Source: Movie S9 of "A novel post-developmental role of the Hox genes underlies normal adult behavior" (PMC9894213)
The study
The authors lower the Hox gene Ultrabithorax in neurons of adult Drosophila, after development is over, and test flight. They also study how dopaminergic (TH) neurons relate to the motor neurons of the dorsal longitudinal flight muscles (Dlm).

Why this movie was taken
It tests for a functional connection between TH neurons and Dlm motor neurons. The fly carries TH-LexA, LexAOP-CsChrimson (a channel that lets red light activate TH neurons) and Dlm-Mn-Gal4, UAS-GCaMP6m (a calcium sensor in Dlm motor neurons; green, brighter when calcium rises). The caption says the imaged motor neurons project into the Dlm muscles. Red light is given during the experiment, but the frames do not mark when it is on. There is one panel, with no labels, clock or scale bar; the frame interval and scale are not stated. The text mentions controls, but none is labelled here. The file has 45 frames. The text given does not identify the large dark round area at the right of the last frame.

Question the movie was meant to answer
Does the calcium signal in Dlm motor neuron projections change when TH neurons are stimulated with red light, and if so, where and when?

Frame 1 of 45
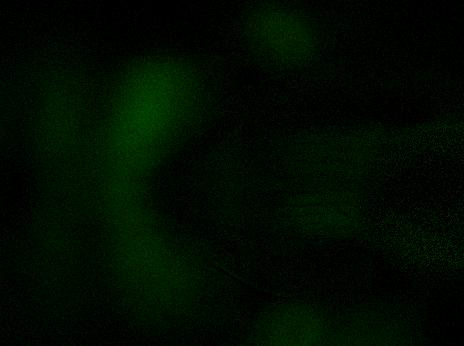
The Dlm motor neurons show no clear activity yet: GCaMP6m is only dim over the dorsal thorax, faintest in strips along its two sides and slightly stronger in the streaked centre. The brightest glow lies elsewhere, in a band curving behind the scutellum, the wedge-shaped rear of the thorax, and in patches outside the thoracic sides. Dlm projections are not expected there, so abdomen, wings or autofluorescent cuticle are likelier sources. Empty gaps, and grain that is not strongest where the glow is brightest, suggest a resting image has already been subtracted, so the band may mark a difference in posture. No single axon or terminal is resolved.

In Drosophila generally, five motor neurons per side drive the six Dlm fibres that depress the wings. Each fires only every 20th to 40th wingbeat, because stretch activates the muscle while motor spikes set its calcium (PMC10232364). Each spike opens voltage-gated calcium channels in the terminals, so GCaMP reports firing indirectly.

The experiment uses red light to open CsChrimson and depolarise TH neurons. If these excite the motor neurons, directly or through interneurons, calcium should rise in the projections. Dopamine acting through G-protein-coupled receptors would probably give a slow, graded change, and could also suppress firing. Light timing is unmarked.

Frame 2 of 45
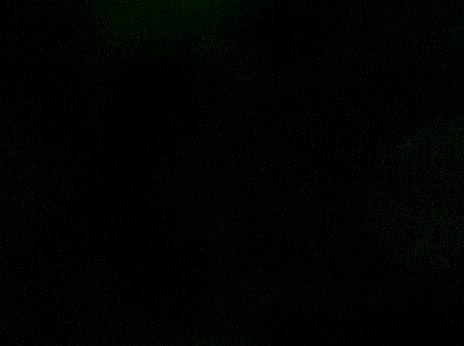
The motor neurons probably have not lost their calcium here, although the glow almost vanishes in one step. The signal is now lowest along the former curved band behind the scutellum and in the patches beside the thorax, so the places that glowed most are now darker than their surroundings. Falling calcium should not do this: GCaMP6m keeps some fluorescence at low calcium, so sensor-rich tissue should still match or exceed its surroundings. Subtraction of an average resting image is a likely explanation, in which case this frame shows change from rest and anything dimmer than rest is cut to black. Because the reversal is strongest outside the thorax, a change in the position of wings, abdomen or body between frames 1 and 2 probably accounts for most of it.

The two sides of the dorsal thorax, where Dlm projections could be, are now as dim as the rest. The weak glow at one edge and the grain over the rounded structure at the front of the thorax are too faint to call firing, and inhibition by TH neurons cannot be inferred. Frame 1 is a poor baseline, because it probably caught the fly in a different posture.

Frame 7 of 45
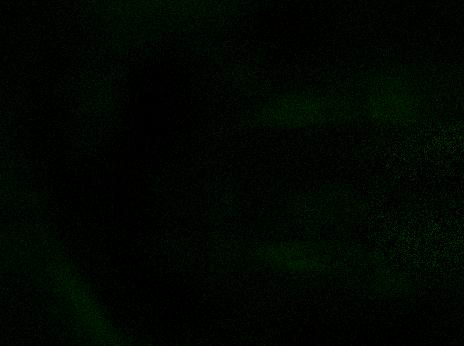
Calcium is probably beginning to rise in the Dlm motor neuron projections: GCaMP6m brightens along two strips, one on each side of the dorsal thorax, from about frame 4 and a little further with each frame. The strips brighten in place rather than sliding, which favours calcium over drift, though the signal is still very weak. A graded, sustained climb suggests calcium accumulating over repeated spikes, or a slow modulatory drive, rather than one spike; the unknown frame interval prevents choosing. In the latest frame the centre of the thorax and the rounded structure in front also brighten slightly, so part of that last step may not be calcium.

TH neuron activation could be the cause, but with light timing unmarked, so could spontaneous firing or CsChrimson opened by the imaging light. The curved band stays at the display floor, still consistent with a subtracted resting image, so a small change there would be hidden. The oblique line beyond it appears only in this latest frame and lies behind the thorax, away from the Dlm muscles, so it is probably the edge of a moving wing, leg or abdomen rather than a responding projection.

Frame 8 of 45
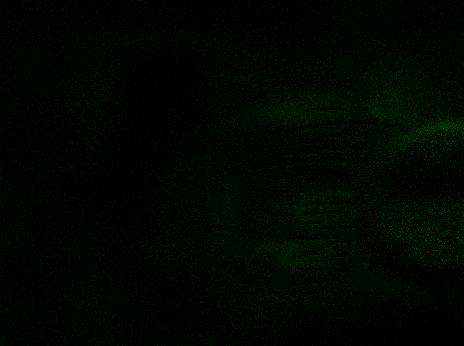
The Dlm projections probably keep a modest calcium rise while the fly's body shifts. GCaMP6m stays raised along the strips on both sides of the dorsal thorax, slightly above frame 7, and the glow in the centre between them, which began in frame 7, grows further. Fine lines sharpen across this centre, probably rows of bristles or other surface detail on the overlying cuticle, as expected if the thorax has moved slightly against a subtracted resting image. Some of the new glow may therefore be displacement rather than calcium.

The oblique line behind the thorax is gone, as expected of a passing wing, leg or body edge. In the same step, a bright rim with a dark interior appears around the rounded structure at the front of the thorax, which also looks more like movement or a focus change than motor neuron firing.

Muscle contraction driven by the motor neurons could cause such a shift, but so could spontaneous movement. With light timing unmarked, neither can be tied to TH neuron activation.

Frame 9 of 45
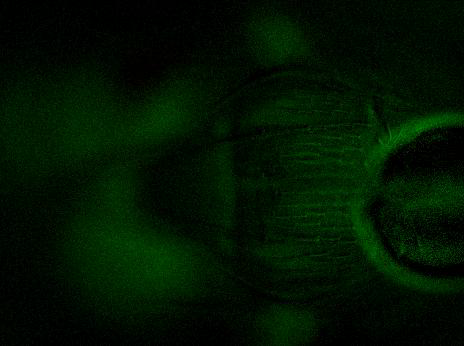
The fly probably makes a large movement here, because nearly the whole view brightens in one step, including places where no Dlm motor neurons are expected. The area behind the scutellum glows strongly, paired patches appear outside the two sides of the thorax, and a bright rim surrounds the rounded structure in front. The outline of the thorax, the groove in front of the scutellum and fine surface lines all sharpen together. Spreading or twitching wings, abdominal bending or a tilt of the body could do this against a subtracted resting image.

Calcium may rise within this event. GCaMP6m roughly doubles or more in the strips on both sides, and the centre of the thorax gains even more, as would be expected if several motor neurons fired. Near-synchronous firing on both sides could come from shared excitatory input, possibly from TH neurons. However, the strips stay weaker than the centre and no brighter than the area behind the thorax, so this frame does not single out the motor neurons.

Stronger illumination alone is less likely, since some surroundings stay dark. With light timing unmarked, the jump cannot be assigned to TH neuron activation.

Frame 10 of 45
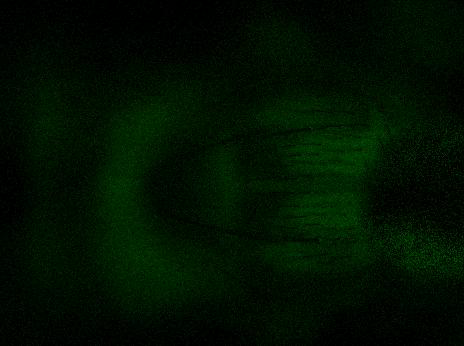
The Dlm motor neuron projections may hold raised calcium while the fly settles from its movement. GCaMP6m stays about as high as in frame 9 across the dorsal thorax, in both side strips and in the centre on either side of a dimmer midline, with its strongest part toward the front. The fine bright lines over the centre have softened, so this gain is less easily explained by displacement, although dark lines remain and the surface may still be offset.

Outside the thorax the jump does not hold: the rim of the rounded structure disappears, the paired patches lose about half their glow, and the area behind the scutellum dims and regains the curved shape seen in frame 1. That redistribution suits wings, abdomen or body changing position. The uneven change also argues against a simple shift in illumination.

The thorax is therefore the better candidate for a response, and a lasting signal there would fit repeated spiking. But frames 1, 9 and 10 share the same band behind the scutellum, so they may share a posture, and dependence on TH neurons remains untested without light timing.

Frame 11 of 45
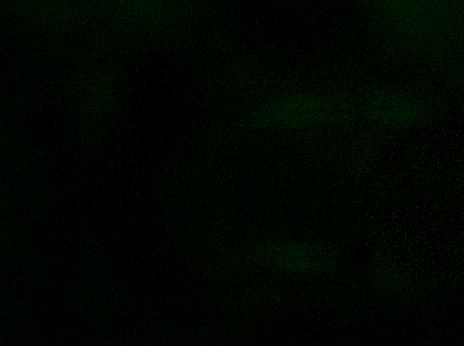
The Dlm motor neuron projections are back near the weak level of frame 7. The GCaMP6m gain over the centre of the thorax and in the curved band behind it disappears almost completely in one step, and the side strips lose about two thirds, so the larger rise of frames 9 and 10 was transient. If it was calcium, firing probably stopped and pumps and exchangers cleared the ion. GCaMP6m typically takes a substantial fraction of a second or longer to dim, so such a drop is plausible only if frames are far enough apart.

The fine lines over the thorax vanish together with the glow, however, and one arm of the band outside the thorax is again darker than its surroundings. The fly returning to its resting posture against a subtracted resting image would do all of this at once, so movement remains the simpler reading of much of frames 9 and 10.

Faint paired strips remain on both sides of the dorsal thorax, about as bright as those of frame 7. They may hold slight residual calcium, but the signal is very weak and cannot be tied to TH neuron activation.

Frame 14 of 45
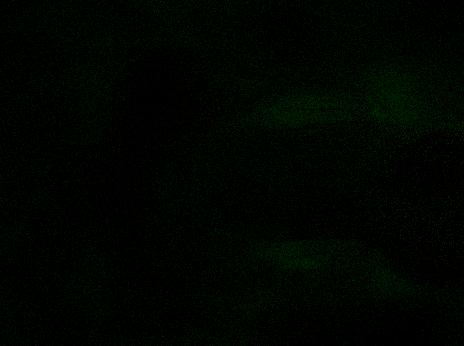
The Dlm motor neuron projections probably hold a small, sustained calcium rise, since GCaMP6m in the strips on both sides of the dorsal thorax stays nearly constant through every frame. My frame 11 reading of residual calcium now looks weaker, because a remnant being cleared should fade. Steady low-rate firing, or a slow modulatory drive that keeps the terminals slightly loaded, would fit better, though a lasting small change in body position would too.

On one side, the patch at the front corner of the thorax becomes rounder and ends slightly brighter, while its partner on the other side hardly changes. This could be more calcium in a neighbouring projection. However, the rounded structure darkens next to it over the same frames, and such a bright-dark pair also suggests displacement.

The curved band behind the scutellum stays at or near the display floor. It lies outside the thorax, and a small change there could be hidden, so it cannot show that the response is local. All of this signal is very weak, and without light timing it cannot be tied to TH neuron activation.

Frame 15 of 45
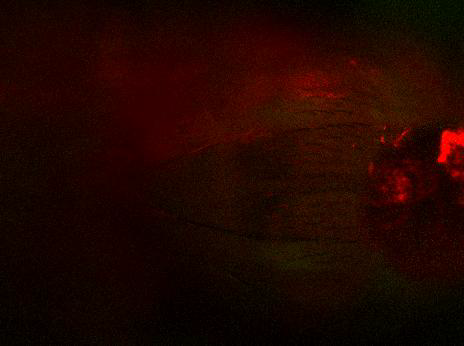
TH neurons are probably receiving their red stimulus now, because a long-wavelength signal absent from earlier frames appears in one step across the fly. It is strongest on the rounded structure at the front of the thorax and in sharp glints there, as expected of light scattered from surfaces rather than from motor neurons. If so, CsChrimson should open and depolarise TH neurons within milliseconds.

The Dlm motor neurons show at most the start of a response: GCaMP6m in the side strips is about 40 to 50 percent above frame 14, and the centre of the thorax gains slightly more. The two strips gain similar amounts although the red signal is about twice as strong on one side, so stimulus light leaking into the sensor channel does not simply explain it. The fine dark lines returning over the thorax suggest some displacement, which could. A stronger delayed response through interneurons or slow dopamine receptors remains possible.

If this is the first pulse, the changes of frames 7 to 14 came before it and were probably spontaneous activity or movement, so my earlier suggestions of TH drive now look weaker.

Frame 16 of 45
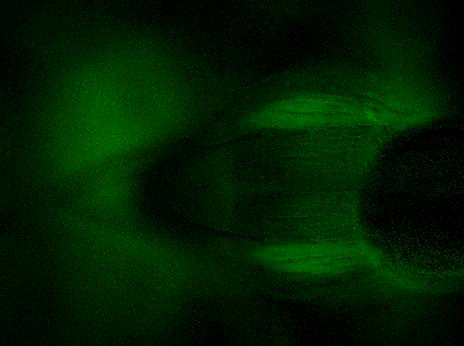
The Dlm motor neuron projections now probably carry a large calcium rise, just after what looks like the red pulse that drives TH neurons. The long-wavelength signal is gone, and GCaMP6m jumps about fourfold in one step in the strips on both sides of the dorsal thorax. The centre between them rises too, to a lower level. In the study's flight muscle recordings (Movies S2 and S3), the same strips and centre brighten when the thorax becomes active, which supports the location.

The nearly symmetrical gain would fit TH neurons exciting motor neurons on both sides, with spikes opening calcium channels in their projections. Leaking stimulus light cannot explain it, since that light is off.

Much of the step is not specific to the motor neurons, however. The area behind the scutellum, outside the thorax, brightens as strongly as the strips. Wings leaving the abdomen, or a bent abdomen, could uncover this glow; flight starting would be one reason, but no wing is resolved. A lasting change of posture or focus could therefore add to the strips. The frame cannot separate direct input from interneurons, or TH drive from the fly's own reaction to light.

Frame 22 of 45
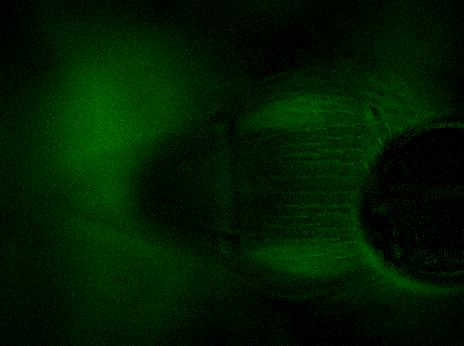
The Dlm motor neuron projections probably keep much of their calcium rise while slowly losing its peak. GCaMP6m in the side strips stays close to its highest level for about three frames, then declines gradually on both sides to about three quarters of the frame 16 signal, still far above its level before the pulse. Unlike the one-step loss in frame 11, this decay suits calcium being cleared while firing slows, or continued low-rate spiking, perhaps sustained by TH neuron activity or slow dopamine signalling.

The body also shifts. Fine lines sharpen over the centre of the thorax, most clearly in frames 19 and 20, and a paired light-dark line marks the groove in front of the scutellum. Muscle contraction driven by the motor neurons could do this. These lines lie on the surface, so they are poor evidence of calcium, and some of the dimming in the strips may be refocusing.

The diffuse glow behind the scutellum does not decline at all. It probably comes from the abdomen or another structure outside the thorax, and its steadiness shows that the fall in the strips is not a general loss of light or bleaching across the view.

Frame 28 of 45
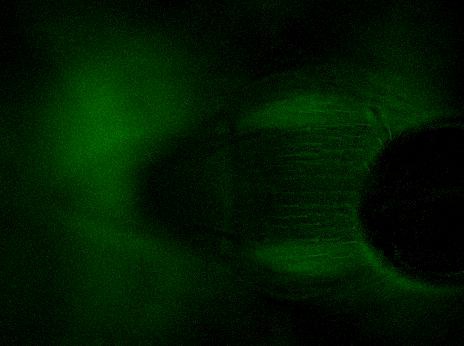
The Dlm motor neuron projections probably keep raised calcium, now falling only slowly, because GCaMP6m in the side strips ends about 8 percent below frame 22 and well above its level before the apparent red pulse. In frame 23 the strips dim by about a quarter as fine lines sharpen over the thorax, then recover over three frames to slightly above frame 22 before slipping back. The sharpening suggests movement or refocusing, although a brief pause in firing followed by renewed entry cannot be excluded.

Without new entry, pumps and exchangers should keep lowering calcium toward rest, so such a slow fall suggests continued spiking, perhaps sustained by persistent TH neuron activity or slow dopamine signalling. A lasting change of body position against a subtracted resting image could also hold the strips bright.

The diffuse glow behind the scutellum hardly takes part in the frame 23 dip and loses only a few percent, whereas both strips and the centre of the thorax dip and recover together. The thorax therefore still behaves differently from the tissue behind it. No new pulse is visible.

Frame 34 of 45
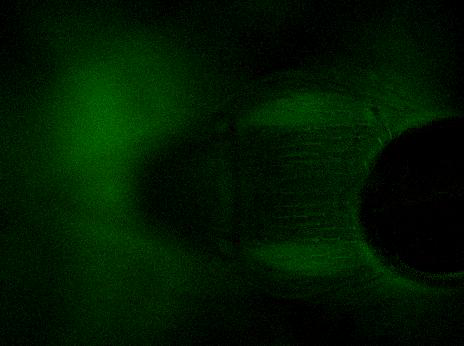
The Dlm motor neuron projections probably keep much of their raised calcium, although GCaMP6m in the side strips slips a further 7 to 9 percent on both sides. The glow behind the scutellum loses almost nothing, so this is not a general loss of light. No new long-wavelength pulse appears, so if this is calcium, entry must be outlasting the apparent stimulus, probably through continued spiking at a slowly falling rate. Persistent TH neuron activity or slow dopamine signalling could sustain it, but so could the fly's own motor activity.

The body moves at frame 31: lines sharpen briefly over the centre of the thorax, and a rim appears at the far edge of the rounded structure. The lines soften again by frame 32, but the rim remains, so the thorax probably settles in a slightly new position. The strips change little across this shift, which weakens the lasting offset I offered at frame 28 as an explanation for the sustained signal. The movement could be muscle contraction, but no matching calcium step shows that motor neurons drove it.

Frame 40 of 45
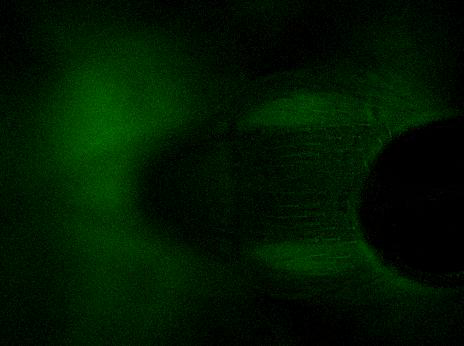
The Dlm motor neuron projections probably still hold raised calcium, but GCaMP6m in the side strips ends about 7 percent below frame 34, continuing a slow decline with no new long-wavelength pulse. Continued spiking at a slowly falling rate could maintain it. The signal is still far above its pre-pulse level, so a lasting change in posture or focus after the pulse cannot be excluded.

The body moves repeatedly over these frames. Lines over the centre of the thorax sharpen abruptly at frame 35, partly relax, sharpen more weakly around frames 37 and 38, then soften by frame 40. The strips vary only modestly through this, and not in step with each sharpening, so calcium there does not visibly follow each movement. Intermittent muscle contraction or other body movement could cause the shifts, but nothing links them to individual motor neuron bursts.

The rim at the far edge of the rounded structure has largely gone, so the new resting position I proposed at frame 34 was probably temporary.

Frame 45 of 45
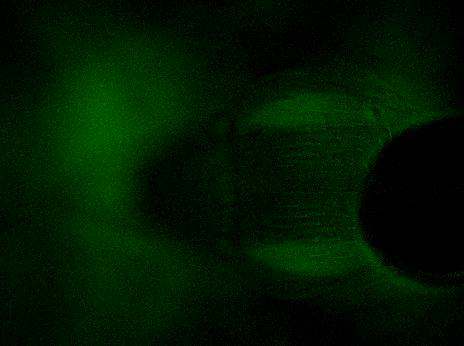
The Dlm motor neuron projections probably keep raised calcium to the end of the movie and may gain some in the last frame. GCaMP6m in the side strips sinks to its lowest level since the apparent red pulse in one strip, and close to it in the other, at frame 43. At frame 45 it is 11 to 15 percent above frame 40, with no new long-wavelength pulse.

The body makes its strongest recent movement in between, at frame 44: lines sharpen over the thorax, the rounded structure gains a bright rim and the strips break into lines. The dimming comes before this movement, so displacement at frame 44 did not cause it. By frame 45 the lines have softened, yet the strips and the centre of the thorax are brighter while the glow behind the scutellum is not. Renewed motor neuron firing with a brief muscle contraction could do this, but so could the thorax settling at a slightly different focus.

Overall, the strips brighten just after the apparent red pulse, lose about a third of that signal and never return to their earlier level. That fits lasting excitation by TH neurons, but without recovery, marked light timing or a labelled control, a response to light itself or a lasting posture change remains possible.

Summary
In flies generally, Dlm motor neurons fire slowly to set calcium in the stretch-activated wing-depressor muscles (PMC10232364). Here GCaMP6m reports calcium in their projections, seen through the dorsal thorax, while CsChrimson lets red light depolarise TH neurons, which could excite them directly, through interneurons or by slow dopamine signalling. A resting image is apparently subtracted throughout. Strips on both sides of the thorax brighten weakly from about frame 4 and remain faintly raised at frame 14. A broader brightening at frames 9 and 10 reverses by frame 11 and, since it extends outside the thorax, looks largely like movement. A long-wavelength signal at frame 15 is probably the red pulse. The strips gain slightly then and jump about fourfold at frame 16, probably as calcium enters during spiking. They fall to about three quarters of that signal by frame 22, decline slowly to frame 43 and rebound at frame 45. The glow behind the scutellum also jumps at frame 16 but then loses only about 6 percent. The frame interval is unknown, so durations cannot be given.

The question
The movie answers partly. GCaMP6m rises in the side strips and, less strongly, in the centre of the dorsal thorax, where Dlm projections are expected. The strips are weak at frame 14, gain modestly during the apparent pulse at frame 15, brighten strongly at frame 16 and keep about two thirds of that signal at frame 45. This order supports functional excitation by TH neurons. It does not prove it: the pulse is inferred, only one is seen, there is no recovery, weak brightening precedes it, and tissue outside the thorax brightens at the same step, so posture or focus also changed. No calcium control is labelled. In the study's behavioural Movie S4, red light makes a TH-CsChrimson fly spread its wings while the control keeps its wings folded, which makes a reaction to light alone less likely but does not test calcium. The movie cannot distinguish direct from indirect connection.

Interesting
1. The strips stay bright long after the apparent pulse. TH neurons or slow dopamine signalling could keep motor neurons spiking; in Movie S4 the TH-CsChrimson fly also keeps its wings spread after the red light ends. Confidence is low to moderate, because focus may have changed. Record motor spikes with a calcium-independent reference fluorophore, follow recovery, and block dopamine receptors.

2. The glow behind the scutellum, where no Dlm projections are expected, appears together with the strips and then stays nearly constant while they decline. The wings may have left the abdomen as flight began, or the body may have shifted. The different time courses are clear, the cause uncertain. Film the wings during imaging, and use a calcium-insensitive fluorophore in the same neurons.

3. The strips brighten weakly before the apparent pulse, and most later movements lack a matching calcium step, but the strips and centre of the thorax brighten after the movement at frame 44. The early rise could be spontaneous firing or CsChrimson opened by imaging light; the late one could be a new burst or refocusing. Confidence is low. Image flies without CsChrimson or retinal, and record Dlm muscle potentials alongside body motion.

